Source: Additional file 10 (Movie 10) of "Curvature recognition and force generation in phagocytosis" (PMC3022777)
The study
The authors feed living budded yeast to Dictyostelium discoideum cells and film, by confocal microscopy, how the cells handle a particle made of two rounded lobes (mother cell and bud) joined by a concave neck. The yeast is a Saccharomyces cerevisiae mutant arrested in budding. A cell takes up a particle by extending a cup of membrane around it.

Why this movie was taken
It is one of the recordings used to look at conventional, filament-forming myosin-II in cells interacting with budded yeast. The Dictyostelium cell expresses GFP-myosin-II heavy chain (green) and mRFP-LimEΔ, a label for filamentous actin (red). The yeast carries no fluorescent label, and no brightfield image is seen in the first and last frames. Single panel, two colours merged. Frames are 1 s apart; 185 frames, so about 3 min. No clock is printed. Scale bar 10 µm.

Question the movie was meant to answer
Where is myosin-II in the cell, compared with filamentous actin, while the cell interacts with a yeast particle, and does this change over time?

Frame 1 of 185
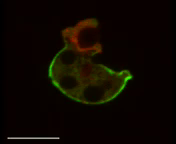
This Dictyostelium cell is already engulfing a yeast, and its cortex is divided between two machineries. Actin polymerising beneath the membrane normally pushes a phagocytic cup outward around a particle, while myosin-II assembles into bipolar filaments that pull on cortical actin, generating tension and contraction, classically at the rear and sides of a moving cell.

Here the cup grips a round, unlabelled body about 4 µm across, presumably one yeast lobe, and is still open on the side away from the cell. LimEΔ marks dense filamentous actin along the cup wall and into its lips, where myosin-II shows no comparable enrichment. Myosin-II instead lines the cortex of the cell body, strongest along the flanks and at a small protrusion far from the cup, and fades where the body narrows into the cup base. The dark rounds in the cytoplasm are vacuoles or earlier meals; the central patch with LimEΔ but little myosin-II is probably the nucleus, which the small probe can enter.

The second lobe and the neck cannot be seen, so the particle's orientation is a guess. The movie can test whether myosin-II stays out of the cup or joins it as the membrane advances, stalls at the concave neck, closes or retracts.

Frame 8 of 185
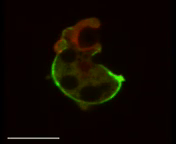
The cell body contracts while the cup nearly stands still. At the rear, the small protrusion collapses within about 4 s into a dense knot of myosin-II and is drawn in by roughly 1.5 µm, as expected if filaments are shortening the cortex there.

Contraction also raises pressure inside the cell, which probably explains two rounded bulges, one beside the cup base and a later one on the opposite side of the body. Both look like blebs, where membrane lifts off the cortex and cytoplasm flows in: myosin-II still marks a line at their bases, and the first gains LimEΔ at its outer rim only seconds after appearing, suggesting that a new actin cortex is assembling. Actin-driven protrusion is the alternative.

Around the yeast, LimEΔ still lines the cup and the lips barely advance. Myosin-II appears on a bulge behind the cup as LimEΔ fades there, and lines the outer side of the nearer lip, but does not accumulate on the yeast-facing membrane.

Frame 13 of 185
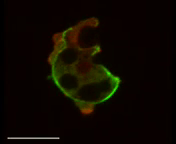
The cell keeps contracting, and its blebs are being rebuilt as actin-capped protrusions. The bulge opposite the cup had no LimEΔ rim at first; it gains a small cap within about 2 s, then widens and advances roughly 1 µm as that cap grows. The delay supports a bleb start, but the later advance suggests that actin polymerisation now helps push. Two more bulges emerge beside the first along the flank near the cup base and also gain LimEΔ at their outer edges. Myosin-II remains as a line across their bases, probably the old cortex left behind.

The rear myosin-II knot shrinks and dims while being drawn in by nearly 1 µm, consistent with filaments disassembling or spreading into the neighbouring cortex.

The cup lips still do not advance, and LimEΔ weakens along the yeast-facing wall. Myosin-II strengthens at the nearer lip and faintly outlines the farther tip, hinting that the cup is losing its actin-dominated, protrusive state; closure or retraction remains undecided.

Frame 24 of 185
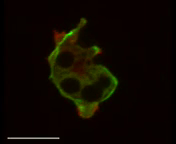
The cell is now withdrawing one side of its cup. The farther lip loses LimEΔ and thins first. Its tip then swings about 2 µm away from the mouth, leaving a slim process with a small knob that no longer follows a rounded particle. Meanwhile, the myosin-II line beside the cup base straightens, brightens and extends up the lip's outer side. This suggests that actin loss removes the wall's support while myosin-II pulls from outside, although the lip leaving the focal plane could add to the thinning. The nearer lip holds its place with myosin-II and a small LimEΔ spot at its tip.

The protrusion opposite the cup soon stops advancing as its LimEΔ cap disperses; LimEΔ later returns along its sides. Myosin-II enters it while the line across its base breaks up, as expected if the old cortex dissolves and a new one forms outside it. Myosin-II also dims along the rear cortex while its total in the cell hardly changes, so filaments there are probably disassembling or moving elsewhere rather than bleaching.

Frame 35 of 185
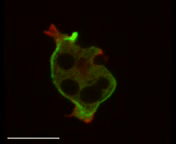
The cell actively pulls in the farther lip of its old cup. Myosin-II brightens first at the lip's base, then fills the process to its tip, while the process shortens and thickens and its tip draws back about 3 µm in 11 s. Crowding by shortening contributes, but the strong rise probably needs new filament assembly or flow from the neighbouring cortex. This favours real withdrawal over drift out of focus. The cup no longer wraps a rounded body there, though the unlabelled yeast's fate is invisible.

The nearer lip does the opposite: myosin-II fades as LimEΔ grows at its tip, then lines a concavity about 2 µm wide on the side facing the body flank, and a faint arm begins to curve around it. This looks like a new cup, on another part of the yeast, another particle or simply fluid.

LimEΔ-rich, myosin-poor spikes fork from the flank bulge, and a renewed cap pushes the opposite protrusion about 1 µm outward, with myosin-II arching behind it.

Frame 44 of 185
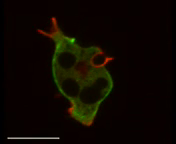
The cell builds a second cup almost entirely from actin while finishing the withdrawal of its old lip. LimEΔ spreads from the nearer lip around the base of the concavity within about 2 s, and the outer arm then joins it, leaving only a narrow gap in a ring about 2.5 µm across. Myosin-II shows no enrichment on this ring, so near-closure in this plane appears to be driven by actin polymerisation rather than a contracting myosin-II purse-string. From about frame 41 the arm's tip grows outward as a spike instead of following the curve, perhaps because it has lost contact with a surface; fluid uptake remains possible.

The withdrawn lip shrinks to a small myosin-II dot, drawn in by another 1–1.5 µm, probably as filaments disassemble once their work is done. The flank spikes lengthen by over 1 µm, mostly after frame 39. They could be filopodia or the sectioned walls of another open cup. Myosin-II reaches only their shared base.

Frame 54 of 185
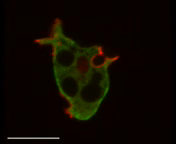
The cell holds its small actin cup at a narrow opening while both rims extend outward. The roughly 2.5 µm ring barely changes, but LimEΔ strengthens in a short stalk on the near lip, and the opposite arm lengthens by about 1 µm as its base fills with cytoplasm. This flared, hourglass mouth would fit a bud held inside, membrane at the yeast neck, and rims spreading onto the mother lobe. That makes the earlier idea that the arm had lost contact less compelling, though the unseen yeast leaves this a guess. Myosin-II shows no band at the constriction.

The flank spikes splay apart and broaden as cytoplasm enters, with LimEΔ retained at their tips and edges, which favours sectioned sheets or cup walls over filopodia. LimEΔ also spreads along the flank below as cortical myosin-II weakens there.

The old lip's myosin-II dot disappears by frame 49, probably through disassembly. The opposite protrusion loses its LimEΔ cap, then rounds and retreats about 1 µm with myosin-II lining its end, consistent with tension replacing protrusion.

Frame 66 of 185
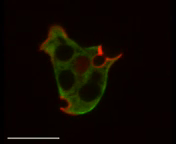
The cell forms another actin-lined concavity while the small ring near the yeast holds steady. Patches of LimEΔ already lay on the flank beside the rounded, retreating end. That membrane now deepens into a smooth pocket about 2 µm across, with LimEΔ continuous along its base and two lips, most clearly from frame 62. Myosin-II remains on the cortex just above and on the convex end beyond, but is not enriched in the pocket. Because no particle is visible there, a macropinocytic cup is as likely as a phagocytic one.

At the ring, LimEΔ consolidates the near lip into a dense, straight block and the opposite arm extends slightly. Myosin-II lines the body-side edge leading to the near lip, still without marking the constriction, so actin alone appears to dominate this apparent hold.

The flank spikes shorten by 1–2 µm and merge into a broad, LimEΔ-edged lobe, further favouring sheets over filopodia. The rounded end retreats another 1 µm with myosin-II strongest on its far side, consistent with continuing contraction.

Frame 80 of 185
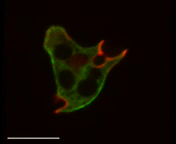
The cell moves from holding to advancing at the small ring, and actin appears to drive it. Both rims grow by a little over 1 µm, mostly after frame 73. The near lip's straight LimEΔ block thins into an arm that curves toward its partner, while the opposite arm lengthens and its base fills with cytoplasm. Together they trace a second rounded surface nearly 5 µm wide at the tips, joined to the unchanged ring by a narrow waist. This strengthens the bud–neck–mother reading and makes a particle-free fluid cup less likely here. Myosin-II stays on the cell-body cortex and marks neither the waist nor the rims, so no purse-string is evident.

Elsewhere, the lobe on the opposite side pulls in its LimEΔ spike by about 1 µm and rounds up; myosin-II then replaces LimEΔ along much of its edge, consistent with tension taking over. The convex end also flattens as its myosin-II line reaches toward the pocket, whose lower lip extends about 1 µm, leaving it open and deeper.

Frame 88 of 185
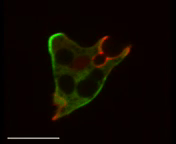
The cell turns its blunt lobe into a contracting rear while actin keeps extending the cup. Myosin-II begins to brighten along the lobe's outer cortex by frame 83, then condenses into an intense crescent around its tip by frame 88. The lobe narrows and its end draws in by about 1.4 µm, while LimEΔ fades from its cup-facing side. Myosin-II also dims in the lobe's interior, suggesting that cytosolic molecules assemble into cortical filaments, although inflow along the cortex and crowding as the surface shrinks may contribute.

At the yeast, both LimEΔ-rich rims lengthen by roughly 1 µm or less, and the near rim bends further toward its partner, as if following a mother lobe. The small ring and waist hold their shape, still without a myosin-II band.

The distant pocket loses its smooth hollow between frames 85 and 87 as cytoplasm fills its upper part and LimEΔ becomes diffuse there. Its lower lip extends by over 1 µm, so this may be a collapsing cup or a fold entering the focal plane.

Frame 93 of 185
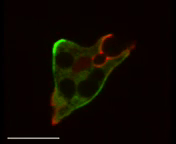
The cell keeps contracting its myosin-II-capped lobe while actin builds separate protrusions at the cup and the former pocket. The lobe's end draws in by another 1.2 µm or so in 5 s. Its crescent stays intense, and from about frame 91 a fainter band of myosin-II spreads onto the cup-facing shoulder, through new filament assembly or cortical flow.

Around the inferred yeast, the near rim curls forward by about 0.7 µm. The opposite rim sends out a thin LimEΔ-rich tip, nearly 1 µm long, ahead of its myosin-II-containing cytoplasm. The tips stay 4.5–5 µm apart, so the cup lengthens without closing. LimEΔ is densest at two spots flanking the unchanged waist, perhaps an actin collar cut in section at the neck; myosin-II marks no matching spots.

Cytoplasm fills the distant pocket, and LimEΔ now edges a blunt, advancing margin there, favouring conversion into a protrusion over completed uptake.

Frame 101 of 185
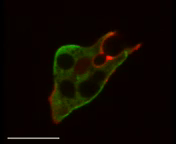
The cell's rear contraction slows as its myosin-II cap spreads, while actin continues to extend the cup. The lobe draws in by about 1.2 µm, mostly before frame 98. Its intense crescent dims and stretches along the cup-facing shoulder, and myosin-II rises in the cytoplasm beneath, consistent with some filaments disassembling as others assemble or flow along the cortex; a cortex tilted in the section could add to the haze.

At the inferred neck, LimEΔ swells from about frame 97 into a bright wedge on the opposite rim's side, while its partner spot stays small. Actin assembly there is therefore uneven, making a uniform collar less certain. Myosin-II still does not mark the waist. Both rims advance by about 1 µm or slightly less, but their tips remain roughly 5 µm apart. By frame 101 myosin-II brightens at the base of the opposite rim's thin tip, behind the LimEΔ rather than within it.

Cytoplasm smooths the distant protrusion's notch. Its tip is farthest out at about frame 97 and then draws back by about 0.7 µm as LimEΔ weakens, so protrusion has already turned to retraction there.

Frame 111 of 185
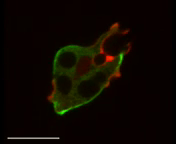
The cell narrows the opening of its cup over the far side of the inferred mother lobe, but one rim does so while drawing back. The opposite rim had pointed past the lobe; after about frame 104 the outer end of its LimEΔ-rich strand pulls in by about 2.6 µm and, by frame 111, bends along the lobe. A LimEΔ patch also appears beyond the near rim around frame 108, probably joined to it out of plane, while the near rim itself sends a knob outward. The visible gap halves to about 2.5 µm. This could be the start of closure or the first step of a withdrawal that happens to bring the rims together.

Myosin-II now condenses along the outer cortex behind the opposite rim, whose cytoplasm-filled corner draws in by about 1 µm. Its position at the base of a shortening strand favours withdrawal; it marks neither the tips nor the neck. There the LimEΔ wedge enlarges while LimEΔ fades around the bud.

Contraction also shifts poles: the old lobe's myosin-II crescent thins, while the distant protrusion loses LimEΔ, retracts over 1.5 µm and gains a myosin-II cap. LimEΔ-rich spikes emerge on the flank below the cup.

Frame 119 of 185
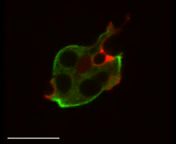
The cell gives up the narrowed opening around the inferred mother lobe. The opposite rim's curved tip straightens by frame 112, then between frames 113 and 114 loses most of its LimEΔ and shortens by about 1.6 µm, leaving a small stub over the myosin-II-lined corner. The LimEΔ strand beyond the near rim swings outward instead of following the lobe, then dims by frame 119. Loss of actin support with tension from behind repeats the first lip's failure, although a shift out of focus may contribute.

Myosin-II also gathers on the near rim's outer face by about frame 115, while LimEΔ keeps the yeast-facing side. LimEΔ strengthens around the bud and the wedge persists at the neck without myosin-II, so actin may hold the bud while the outer cup fails.

Below, cytoplasm fills the space between the flank spikes, making a LimEΔ-edged lobe. The myosin-II-capped rear draws in by about 1.3 µm, its cap spreading toward a neighbouring LimEΔ spike.

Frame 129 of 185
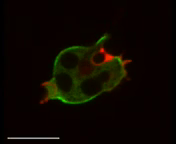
The cell withdraws the near rim of its outer cup while keeping actin at the bud and neck. LimEΔ fades from that rim's tip and then its yeast-facing side as myosin-II extends to the tip, and the rim shortens by over 2 µm. This is the same sequence as the first lip's withdrawal, with actin loss accompanying contraction. The neck spot and wedge persist without myosin-II, so retraction stops short of the neck, where actin may anchor the membrane.

Behind the opposite rim, myosin-II weakens along the cortex, which rounds outward by nearly 1 µm and from about frame 126 grows LimEΔ-rich spikes, consistent with lower tension permitting protrusion.

At the rear, myosin-II's knot dims and smooths as the end draws in. The neighbouring LimEΔ-lined hollow fills with cytoplasm between frames 126 and 129, advancing over 1 µm beyond a faint LimEΔ arc. This suggests a pressure-driven bleb leaving its old cortex behind, though a fold entering focus is possible.

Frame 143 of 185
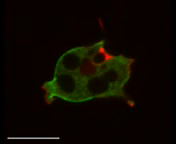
The cell finishes pulling the near rim back to the inferred neck, then stops. Myosin-II condenses into the tip as the rim shortens by a little over 1 µm, peaks around frame 134, and dims once the remaining wedge holds position above the LimEΔ neck spot. Retraction ending there supports neck actin as an anchor. That actin is itself changing: LimEΔ thins along the body-facing side of the bud, and the bright wedge shrinks by frame 143, with myosin-II still not enriched at the neck. A LimEΔ streak appears beyond the rim by frame 141, perhaps cup membrane still lying along the mother lobe outside this plane.

Behind the opposite rim, the myosin-II arc disperses first; the corner then advances about 1 µm and its spikes merge into a broad LimEΔ-edged margin, strengthening the idea that lower tension permits protrusion.

At the other pole, the filled lobe retains LimEΔ along its outer edge while myosin-II gathers at its base and inside by frame 141, and it narrows. This fits a bleb recovering a contractile cortex. A knobbed process on the lower flank probably enters focus.

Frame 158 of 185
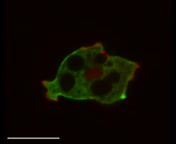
The cell dismantles much of the actin at its bud and neck while contracting a separate process. LimEΔ disappears first from the bud's body-facing wall, mostly by frame 151. The neck wedge then shrinks until only a thin, dimming band lies across the bud's outward side. Yet the bud holds its place and myosin-II still does not gather there, so dense neck actin may not be continuously needed as an anchor. The band could be an oblique slice of the collar, or actin at a sealed mouth; neither release nor uptake is shown. Beyond the rim, the LimEΔ streak shortens toward the cell and vanishes by frame 153, consistent with the last outer cup membrane withdrawing or leaving focus.

The knobbed process draws in by about 2 µm, losing LimEΔ before myosin-II condenses into a bright knot by frame 155, repeating the lips' sequence. The adjoining flank bulges roughly 1 µm, perhaps under pressure. On the near rim, LimEΔ replaces myosin-II along the outer face, suggesting renewed protrusive activity after retraction.

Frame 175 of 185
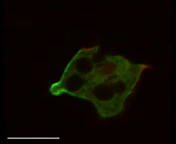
The cell opens the small cup around its inferred bud and reorganises into a contracting rear and a separate front. The last LimEΔ band across the neck nearly vanishes by frame 164. From frame 167 the bud's dark outline joins the outside, which argues against a sealed mouth and revives a role for neck actin in holding membrane there. In another cell of this study (Movie 8) paired actin wedges also disappear about 20 s before the cup opens and the yeast leaves, so release is a reasonable guess here. Myosin-II marks neither the band nor the widening notch, so the opening looks like loss of actin support; an unlabelled yeast cannot be seen leaving.

The filled lobe at the old rear pole repeats the lips' sequence: LimEΔ fades, myosin-II brightens at both sides of its base by about frame 169, then wraps the tip as it draws in about 1.3 µm. Vacuoles and nucleus shift away from it. After the myosin-II knot on the lower flank disperses, the adjoining bulge advances over 2.5 µm without a strong LimEΔ cap, suggesting pressure-driven flow through weakened cortex, though it expands slowly for a bleb. At the former opposite-rim corner, well away from the bulge, a LimEΔ-rich spike lengthens by about 2 µm.

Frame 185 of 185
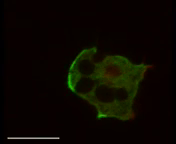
The cell finishes contracting its rear and extends a new front from the lower lobe. Myosin-II lining the rear process condenses into a solid knot by frame 177, partly through crowding as the surface shrinks. The process collapses by about 3.5 µm overall and is absorbed by frame 182. Myosin-II then spreads into a smooth crescent, suggesting cortical flow or filament redistribution.

A LimEΔ patch appears beside the lower lobe around frame 177, and myosin-II-containing cytoplasm fills it from frame 180. Actin thus leads this new advance, probably with pressure helping. Myosin-II brightens at the lobe's opposite corner, so one lobe holds a protruding and a contracting side.

The rim beside the contracting rear loses LimEΔ and gains myosin-II, so its renewed protrusion failed. The bud notch stays open without a myosin-II band. Throughout, actin marked advancing membrane and the inferred neck, while myosin-II mostly marked retracting cortex. Completed uptake was not seen here, and the yeast's fate remains unknown.

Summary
This Dictyostelium cell divides its surface between actin assembly, which extends cups and protrusions, and myosin-II, which accompanies contraction. At 0 s LimEΔ lines an open cup around an inferred yeast lobe, while myosin-II lines the cell-body cortex. Between about 10 and 43 s one lip loses LimEΔ, gains myosin-II and withdraws. Meanwhile, the other lip builds a LimEΔ-rich ring about 2.5 µm across, probably around a bud. From about 70 to 105 s actin-rich rims extend beyond a narrow waist, as if spreading from the neck onto a mother lobe; this lobe lies about 5 µm from the first one, so the yeast turned or a different lobe is held. The gap between the rims then narrows, partly because one rim is already drawing back; that rim fails at about 112 s and the other withdraws between about 117 and 136 s. Actin persists longer at the inferred neck, falls by about 95% between 129 and 164 s, and the small cup opens from about 166 s. Myosin-II-rich rear regions repeatedly form, draw in and disperse as new fronts appear elsewhere. Completed uptake is not seen; release of the yeast is likely but not visible.

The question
Myosin-II lies mainly along the cell-body cortex and on retracting regions, whereas filamentous actin dominates advancing cup rims, the bud-facing membrane and the inferred neck. This arrangement changes: myosin-II enters cup lips or rims as they lose LimEΔ and withdraw. Frames 1, 44 and 88 show the separation; frames 24–35 and 119–134 show myosin-II joining retracting membrane. No myosin-II band appears at the neck during holding, extension or opening (frames 44–185); within the bright neck actin (frames 97–151) myosin-II stays at or below its cytoplasmic level. The movie answers clearly for this cell and section, but only partly for yeast handling: the yeast is unlabelled, other planes are missing, and no completed closure is available to test for a contractile ring.

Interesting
LimEΔ loss usually precedes myosin-II enrichment as lips and processes withdraw (frames 13–35, 114–134, 143–155). Actin loss may license local contraction. I am fairly sure of the sequence, not the causation; measure both signals along membranes in 3D, and compare rim withdrawal in myosin-II-null cells and after local actin disruption.

Neck actin outlasts the outer cup, becomes asymmetric and disappears before the bud notch opens (frames 101–175). Cell-wide LimEΔ signal also fades over the movie, but far too slowly to explain this loss. Other recordings of the study support the reading: paired LimEΔ wedges flank a visible bud neck in Movies 2 and 3, neck markers vanish before the yeast leaves in Movie 8, and a myosin-II-null cell still builds dense actin beside the held lobe in Movie 11. Neck actin may stabilise membrane on concave curvature without myosin-II. Confidence is good for persistence, moderate for the neck position and low for anchoring; use labelled yeast, volumetric imaging and acute Arp2/3 inhibition.

Some bulges emerge before gaining LimEΔ, leaving a cortical line behind (frames 8–13; a similar actin arc at 129), like the actin scar left by Dictyostelium blebs (PMC9037949). They may be pressure-driven blebs converted into actin-driven protrusions. Confidence is moderate early and low later; combine a membrane marker with fast volumetric imaging, and test whether raised osmolarity or myosin-II loss suppresses them.

